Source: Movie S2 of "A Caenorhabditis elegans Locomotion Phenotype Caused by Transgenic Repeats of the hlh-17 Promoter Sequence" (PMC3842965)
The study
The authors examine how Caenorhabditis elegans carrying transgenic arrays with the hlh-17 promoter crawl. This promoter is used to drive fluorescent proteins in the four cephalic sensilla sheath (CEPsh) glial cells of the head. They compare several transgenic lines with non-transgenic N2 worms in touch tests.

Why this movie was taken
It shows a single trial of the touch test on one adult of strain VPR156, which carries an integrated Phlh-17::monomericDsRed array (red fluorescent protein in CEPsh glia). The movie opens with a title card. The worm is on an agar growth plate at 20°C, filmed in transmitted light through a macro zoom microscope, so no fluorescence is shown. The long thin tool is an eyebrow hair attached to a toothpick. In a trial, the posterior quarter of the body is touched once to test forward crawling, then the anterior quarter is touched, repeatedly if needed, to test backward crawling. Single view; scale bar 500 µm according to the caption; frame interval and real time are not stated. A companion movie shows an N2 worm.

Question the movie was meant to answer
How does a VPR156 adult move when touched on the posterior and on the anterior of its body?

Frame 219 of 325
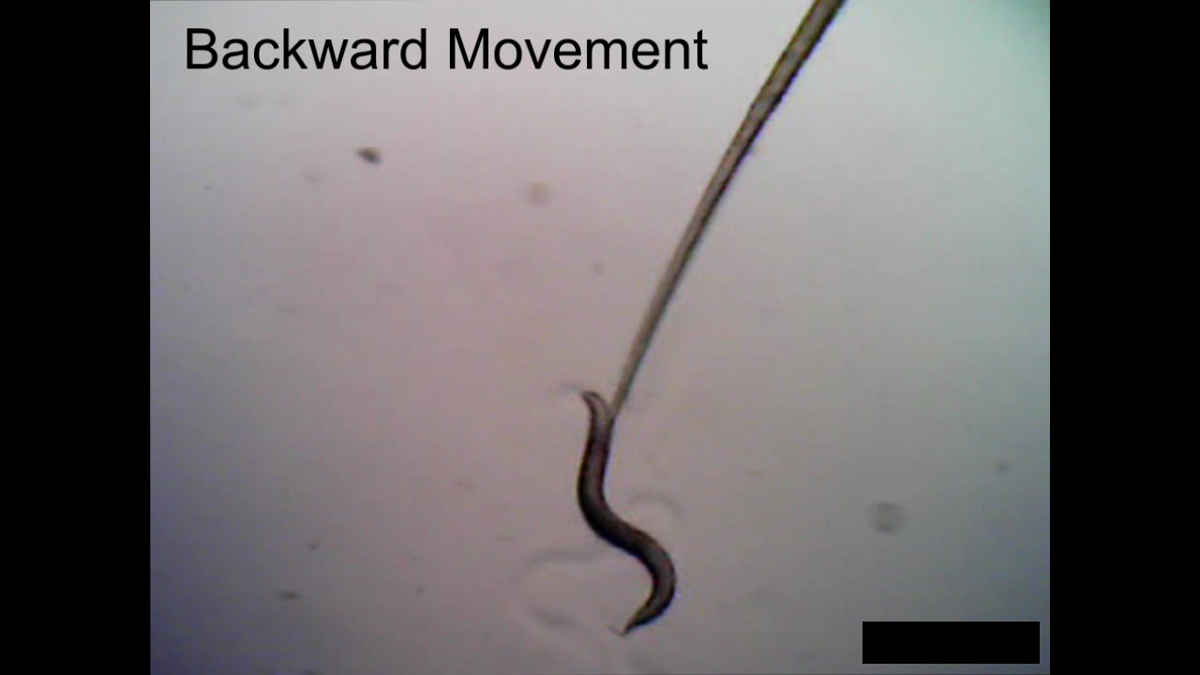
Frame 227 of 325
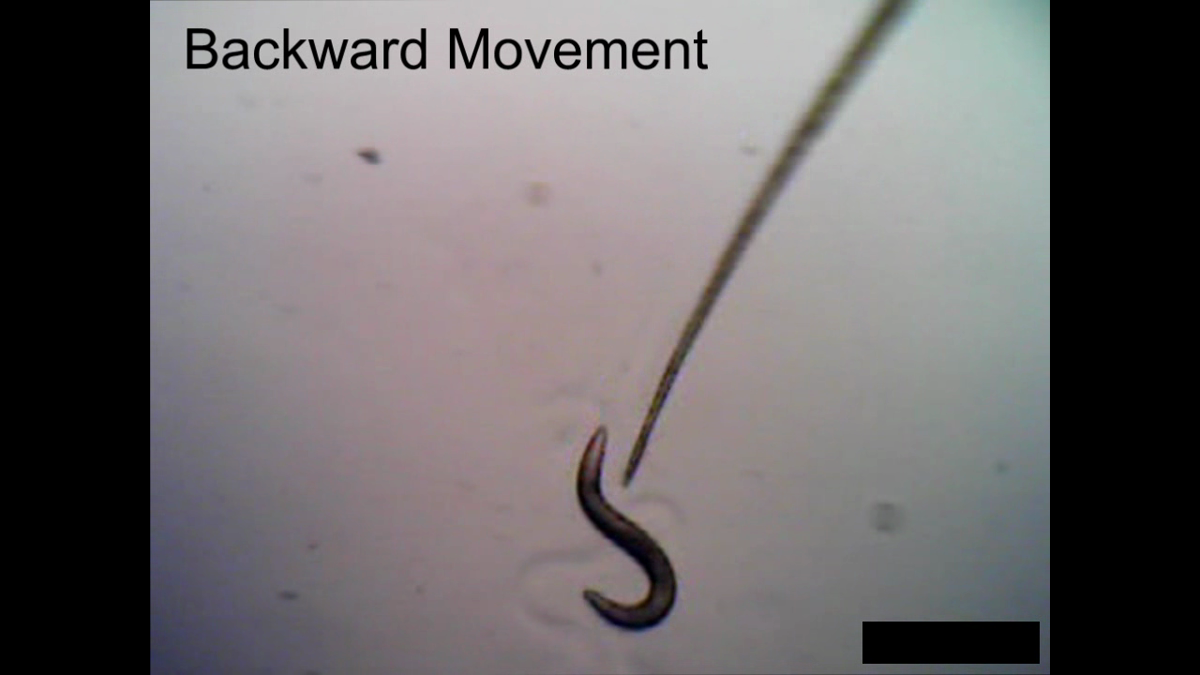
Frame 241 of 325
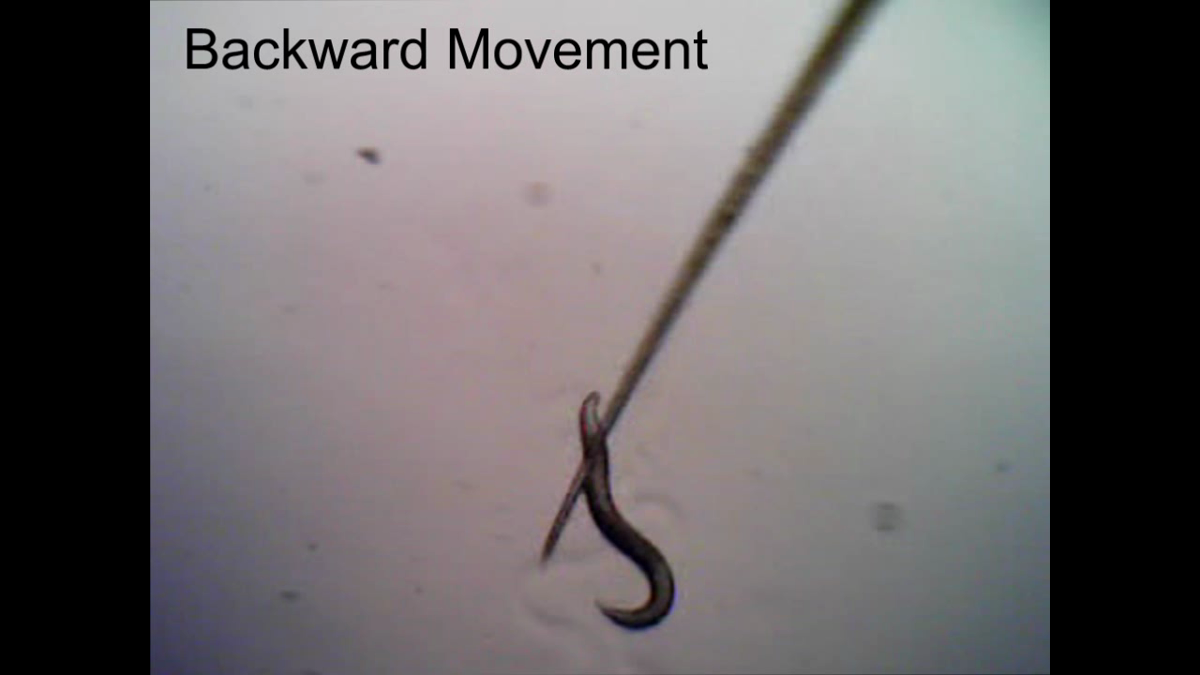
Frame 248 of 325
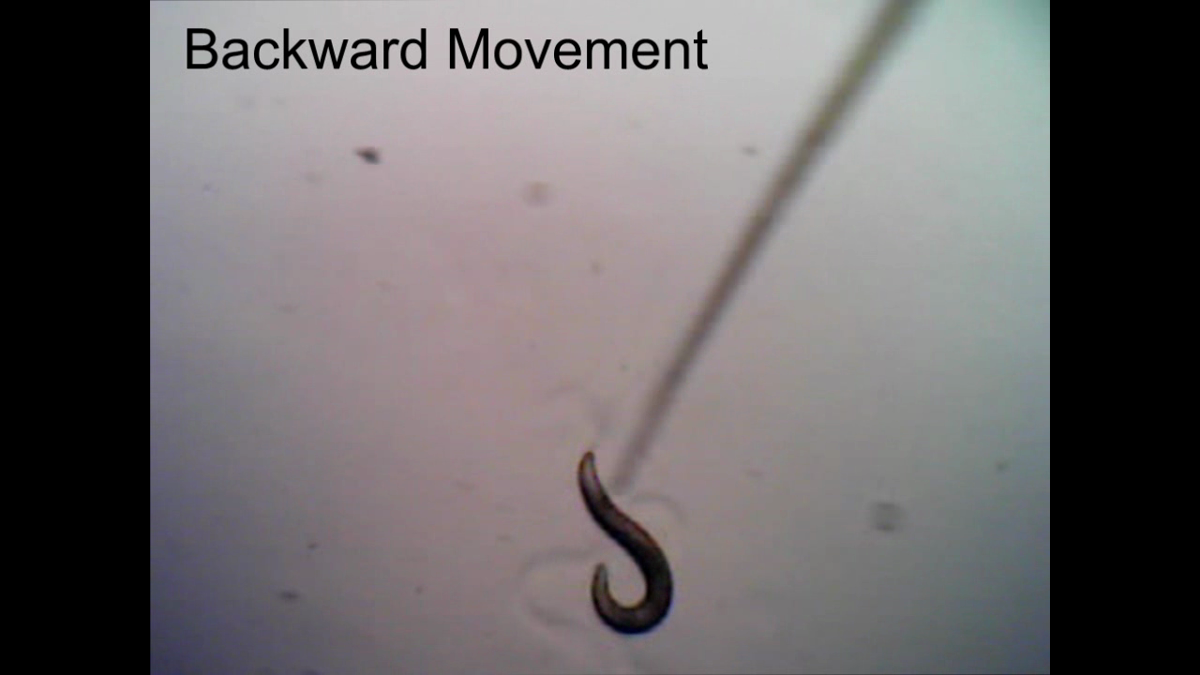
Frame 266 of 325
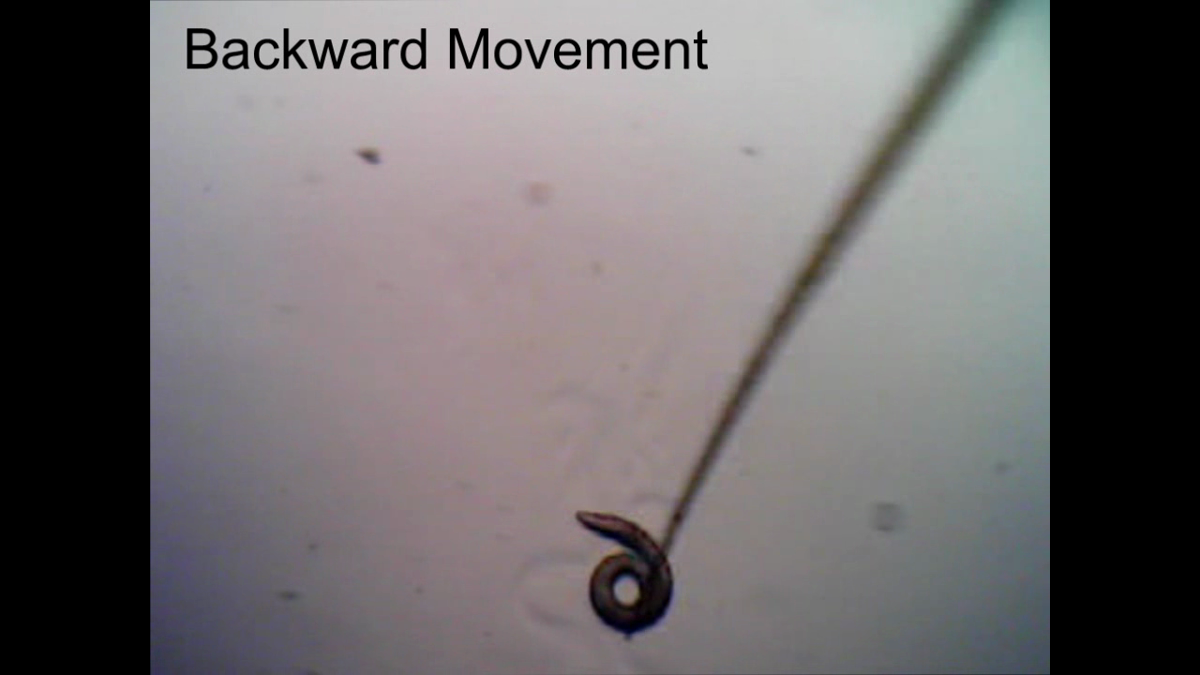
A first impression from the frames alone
Backward waves pass through the mid-body, but the tail does not start the opposite bend. Seen: in both reversals the existing bends stay nearly fixed in the agar while the body slides back, so they pass headward along the body. The tail only deepens one hook (222-231, then 248-250) and closes into a coil by about 251-268. Established: A-type motor neurons drive backing, and posterior ones can generate rhythm themselves. Inference: wave transmission and initiation of a new tail bend are separable here, and the weak step is alternation at the tail end. Missing AVA drive or general muscle weakness fits less well, because the worm does back up and crawls forward normally afterwards. Impaired backing may be the study's own result; the split between transmission and initiation is the more specific point.

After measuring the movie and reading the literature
Backing worm's tail stays bent and coils
When this transgenic worm backs up, bends already on its body still pass toward the head, but its tail holds one bend and winds into a coil; the source paper already uses this to define the defect, and another worm of the same line could make the opposite tail bend.

The strict claim, that the tail does not start the opposite bend, holds for one backing run in one worm (1 of 1) and fails in the only other homozygous worm filmed (opposite bends in 2 of 2 runs). The observation itself is in the source paper.

In the main movie the worm was touched on the head and backed up. I traced its midline and measured the bending. In frames 209-250 the tail kept one bending direction, while the mid-body changed direction as the boundary between bends moved from 0.81 to 0.27 of body length. The tail then wound into a coil on the same side. The tail can alternate: it did so in the same worm going forward.

The controls alternate while backing: the non-transgenic worm five times, the heterozygote four and five times in two runs. Their missing counterpart bend appeared when the leading boundary was at 0.48-0.54, in 6 of 6 onsets; the test worm passed this without one. Two details need changing. The held bend was left over from forward crawling, and the 'two reversals' are one run with a pause.

The interpretation is only partly supported. In Movie S4, one opposite bend came late and stayed shallow, but the other grew as deep as in the normal worm, though slowly. Figure 1C also shows a tail bending the other way before coiling. The tail is thus biased, not incapable. Whether the fault is one-sided in timing rests on one clean case each way and is not established. That wave transmission is intact is also not shown by the main movie, because a body sliding along its own groove looks similar; the Movie S4 worm, which passes a new bend headward, is better evidence. The sides and the motor neurons were not seen.

The paper's Methods count a trial as the ventral coiler phenotype when the front keeps moving backward while the tail stays frozen in a curve, and cite this movie. Figures 1 to 4 plot its frequency, severity and link to promoter copy number. The Discussion names unc-55 and mbl-1 as leads. Related work offers a mechanism, untested in this line: mbl-1 mutants lose the farthest synapses of DA9, the last dorsal motor neuron, and curve ventrally when backing, and DA9 activation bends the tail dorsally.

What is left as new is a curvature measurement in single worms. Many reversals of known orientation would be needed to go further.

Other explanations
1. General, two-sided failure to alternate the tail in backing (first reader's mechanism). For: no tail sign change in the main movie, 1 of 1. Against: S4 made opposite bends in 2 of 2 runs, and the paper reports coils on the ventral side only. About 0.15.

2. Transmission not really tested: a body sliding back along its own groove would also move a fixed bend headward. For: the bends stay nearly fixed in the agar and only old bends are carried in the main movie. Against: S4 passes a newly made bend headward (0.83 at f343 to 0.23 at f479). Cannot be excluded in the main movie; about 0.35 that the split between transmission and initiation is over-read.

3. Missing command drive (AVA) or muscle weakness. Against: the worm backs when touched and alternates its tail going forward. Under 0.05.

4. Omega turn after a normal escape. Against: the coil forms at the tail during backing, and N2 scored 0.003 in the same test. Under 0.05.

5. Artefact of tracking, duplicate frames or tool contact. Against: the same tracking finds alternation in forward runs and controls, and raw frames agree. The tool does overlap the worm at f237-245, so touch could have helped hold the posture then; the bend was already held by f231. Under 0.05.

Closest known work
Nearest: PMC3842965 (source; opened). Same phenotype and same movie, with 'tail paralysis' as a scoring criterion. Left as new: only curvature measurements in single worms.

PMC3353867 (opened): mbl-1 mutants lose the ten most distal DA9 synapses and curve ventrally when backing (42 degrees against 0.8), partly rescued by expression in neurons; authors suggest weak dorsal contraction. Same: ventral bias in backing. Differs: those worms back over many body lengths rather than coiling.

PMC5780044 (opened, passages): A-type motor neurons are local oscillators; after local ablation head and tail make independent reversal waves. Same: regional generation of backing bends. Differs: ablations; no ventral coil in the passages read.

PMC6231761 (opened, passages): DA9 activation bends the tail dorsally; DA9 contacts dorsal muscle and VD neurons. Differs: optogenetics and nerve injury.

PMC4980115 (opened, passages): VD synapses move to the dorsal side in unc-55 mutants; mechanism background.

PMC7986531 (opened, passages): inhibition is needed for fast but not slow alternation; GABA mutants shrink.

PMC6173582 (abstract opening only): AS neurons innervate muscles asymmetrically.

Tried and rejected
The closed coil (f251-277) could not be skeletonised and was judged by eye. A first tracking run returned nothing and was rewritten. S3 was tracked at first only to about f527; its second backing run was added later. Speeds were dropped because of duplicate frames and unstated intervals. N2 onsets of the other junction order (f363, f462) first follow tracking gaps, so they were left out of the phase comparison. The idea that the tail bend is abnormally deep was rejected for the main movie (6.9 against 10.1 in N2), though S4 did reach 13.0. A search for tail coiling after DA9 injury gave no closer paper.

